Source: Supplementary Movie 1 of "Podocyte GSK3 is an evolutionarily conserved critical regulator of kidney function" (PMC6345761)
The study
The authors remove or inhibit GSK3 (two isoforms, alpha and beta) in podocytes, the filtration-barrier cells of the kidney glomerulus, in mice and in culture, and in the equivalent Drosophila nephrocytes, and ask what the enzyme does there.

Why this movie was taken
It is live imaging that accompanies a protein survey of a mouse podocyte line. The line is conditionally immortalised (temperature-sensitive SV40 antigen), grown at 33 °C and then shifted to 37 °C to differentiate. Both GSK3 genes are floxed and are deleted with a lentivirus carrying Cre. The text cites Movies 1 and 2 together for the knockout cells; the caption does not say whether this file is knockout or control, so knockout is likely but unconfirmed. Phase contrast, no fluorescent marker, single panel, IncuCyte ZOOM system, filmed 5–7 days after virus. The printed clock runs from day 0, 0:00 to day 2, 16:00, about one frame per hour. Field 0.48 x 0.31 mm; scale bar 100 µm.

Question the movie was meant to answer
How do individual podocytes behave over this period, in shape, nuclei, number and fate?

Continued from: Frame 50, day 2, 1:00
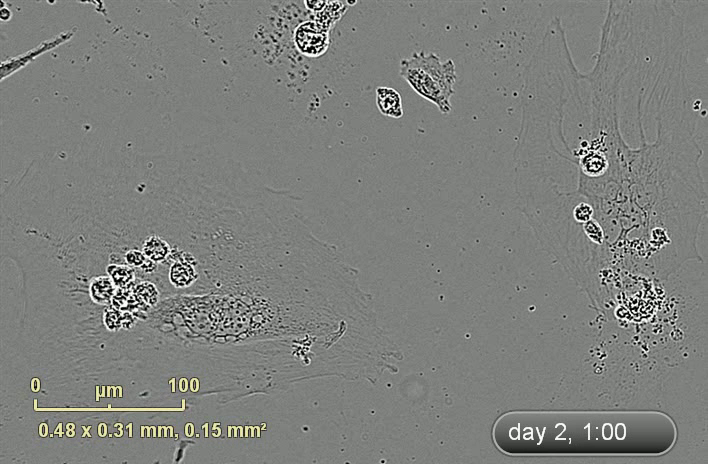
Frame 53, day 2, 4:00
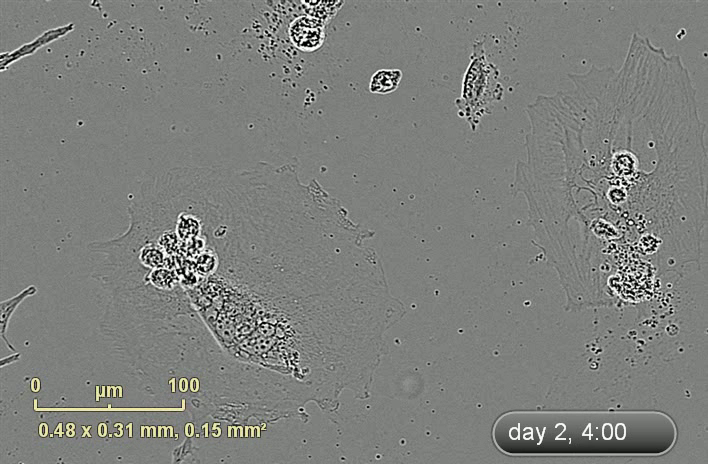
The largest podocyte is contracting and turning its interior. Its far lamella withdraws by at least 50 µm, mostly after 2:00, while its opposite margin ruffles. Its nuclear region swings from nearly horizontal to steeply oblique, mostly in the last hour, and a straight, taut border forms along one flank, probably an actomyosin bundle. Corpses pack against one nuclear end, and the marginal debris is drawn to the other.

By 4:00 the nucleus looks subdivided: several rounded compartments hold their own nucleolus-like bodies, whereas at 3:00 one broad outline enclosed most of them. That supports lobes or multiple nuclei over vacuoles alone, but compression has creased this nucleus reversibly before.

The other giant refills its taut arcs with a radially striated fan as its upper extension withdraws, so the hollowing was remodelling, not collapse. The small podocyte, free of its clump, crawls about 35 µm, then narrows to a granular spindle; its fate is open. Another cell enters where the largest one withdrew.

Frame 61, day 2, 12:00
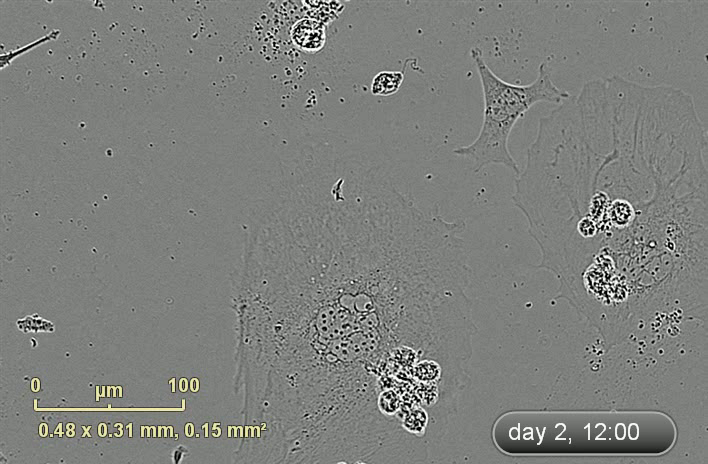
The largest podocyte contracts around its nucleus, then relaxes, flattens and crawls away, leaving bare substrate behind. Its nuclear region is squeezed by 7:00 between the corpses and a taut flank, probably an actomyosin bundle, then opens out from 8:00. The lobes stay separately outlined from 9:00 to 12:00 even though the cell is flat, so passing compression is a weaker explanation than a lobed nucleus or several nuclei. They hold roughly 20–28 nucleolus-like bodies of about 5 µm² each, against 12–15 of about 10 µm² in the single outline before the day 1, 14:00 rounding. A nucleus that broke down and re-formed in pieces, without the cell dividing, would give this pattern; phase contrast cannot count its DNA.

The smooth compartments are mostly vacuoles: two large, clear, nucleolus-free spheres shift around the nuclear edge. Transient rings and arcs in the lamella at 8:00–11:00 resemble circular actin ruffles, which in other cells drive macropinocytosis (PMC5481797) and could feed them. The corpse cluster passes to the nucleus's opposite side, fitting surface cargo.

The small podocyte re-spreads by 5:00 and is a flat, four-armed cell by 12:00, so its narrowing was not death. No division is visible.

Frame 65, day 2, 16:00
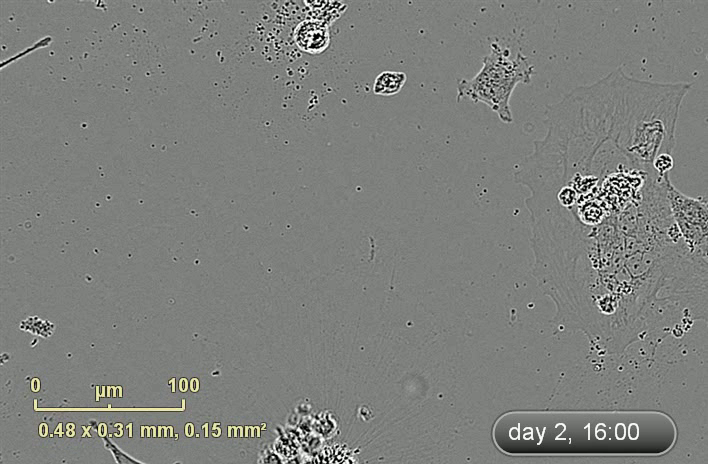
The largest podocyte crawls away, then collapses its sheet abruptly. Through 15:00 it is still about 170 µm wide; its leading nuclear region, with the clear vacuole-like spheres still attached, moves about 50 µm while the trailing lamella withdraws by a similar distance. By 16:00 no sheet is visible, only fine straight fibres fanning from a refractile cluster at the field edge. These are probably retraction fibres left as cortical actomyosin contracts and adhesions release. This is its second such contraction, about 26 hours after the first. A second mitotic attempt, detachment or reversible rounding all remain possible, as the cell body lies among corpses or out of view.

The other giant remains spread. Its corpses converge, one mass travelling about 60 µm. Several rounded outlines with nucleolus-like bodies suggest it too is multinucleate or lobed. A granular neighbour with a wrinkled, ruffle-like margin enters along its flank.

The small podocyte loses its arms and becomes compact and spiky; earlier recoveries leave its fate open. The upper podocyte's remains have not re-spread. The film ends without a clear giant-cell division.

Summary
Podocytes hold their spread shape by balancing actomyosin tension against adhesion, and after the shift to 37 °C this line should stop dividing and differentiate. Here the balance keeps failing and recovering, and at least one cell still cycles. At day 0, 0:00 the cells are strongly spread and very unequal in size. Several collapse on day 0, some probably dying, and one probably divides around 14:00–16:00. The central podocyte rounds by 23:00 and is two cells by day 1, 0:00. Its upper daughter and the podocyte it settled against collapse together and probably die by 6:00; the lower daughter dies or leaves view by 8:00. The largest podocyte rounds at day 1, 14:00, re-attaches by 15:00 and rebuilds its sheet by 18:00 without a visible division. Meanwhile the podocyte below the other giant and the upper podocyte both collapse and end as debris. On day 2 the largest cell's nucleus is lobed; the cell crawls away, then collapses its sheet by 16:00. The other giant remains spread, with much bare substrate around it.

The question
The movie answers this partly. Shape is clear: podocytes repeatedly retract, round and re-spread (day 1, 10:00–18:00). Division is well supported once (day 0, 23:00 to day 1, 1:00). Attached cells in view fall from roughly ten to a few (day 0, 0:00 against day 2, 16:00), by probable death but also by exit from a small field. The largest cell's nucleus changes from one outline with 12–15 nucleolus-like bodies to several lobes with roughly 20–28 smaller ones (day 1, 1:00–12:00 against day 2, 9:00–13:00), but ploidy and nuclear number are unproven. A review reports that losing GSK3 makes differentiated podocytes re-enter the cycle and undergo mitotic catastrophe (PMC12006314), and this film is compatible with that. The companion film starts denser, stays nearly confluent over the same clock and also contains division, but its genotype is not stated here either. Without a confirmed genotype or a death marker, none of this can be attributed to GSK3 loss.

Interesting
1. The largest podocyte rounds and re-spreads within two hours, without two visible daughters (day 1, 13:00–15:00), and its nucleus later has more lobes and more, smaller nucleoli. Failed cytokinesis or an early exit from mitosis could explain this, as could a daughter beyond the field. In cancer cell lines, GSK3 is needed for a strong mitotic checkpoint (PMC6155330), so its loss could favour early exit. Confidence is moderate that the cell passed through mitosis and low for the cause. Live histone and tubulin reporters, a Cre reporter and a wider field would test it.

2. Spread cells collapse within an hour, yet some recover and others do not, and probable daughters are among the lost. This could mean that adhesions are weak relative to contractility, or that faulty division harms the progeny. The behaviour is clear but its cause is speculative. Imaging paxillin and actin with traction force and a caspase reporter, with and without ROCK inhibition, in knockouts and controls would test it.

3. Corpses ride on living podocytes, converge and can be dropped (day 2, 0:00–1:00), suggesting transport by actin flow with little engulfment. Confidence is fairly high for surface cargo and low for defective clearance. A pH-sensitive corpse dye with a membrane marker would separate binding from uptake.

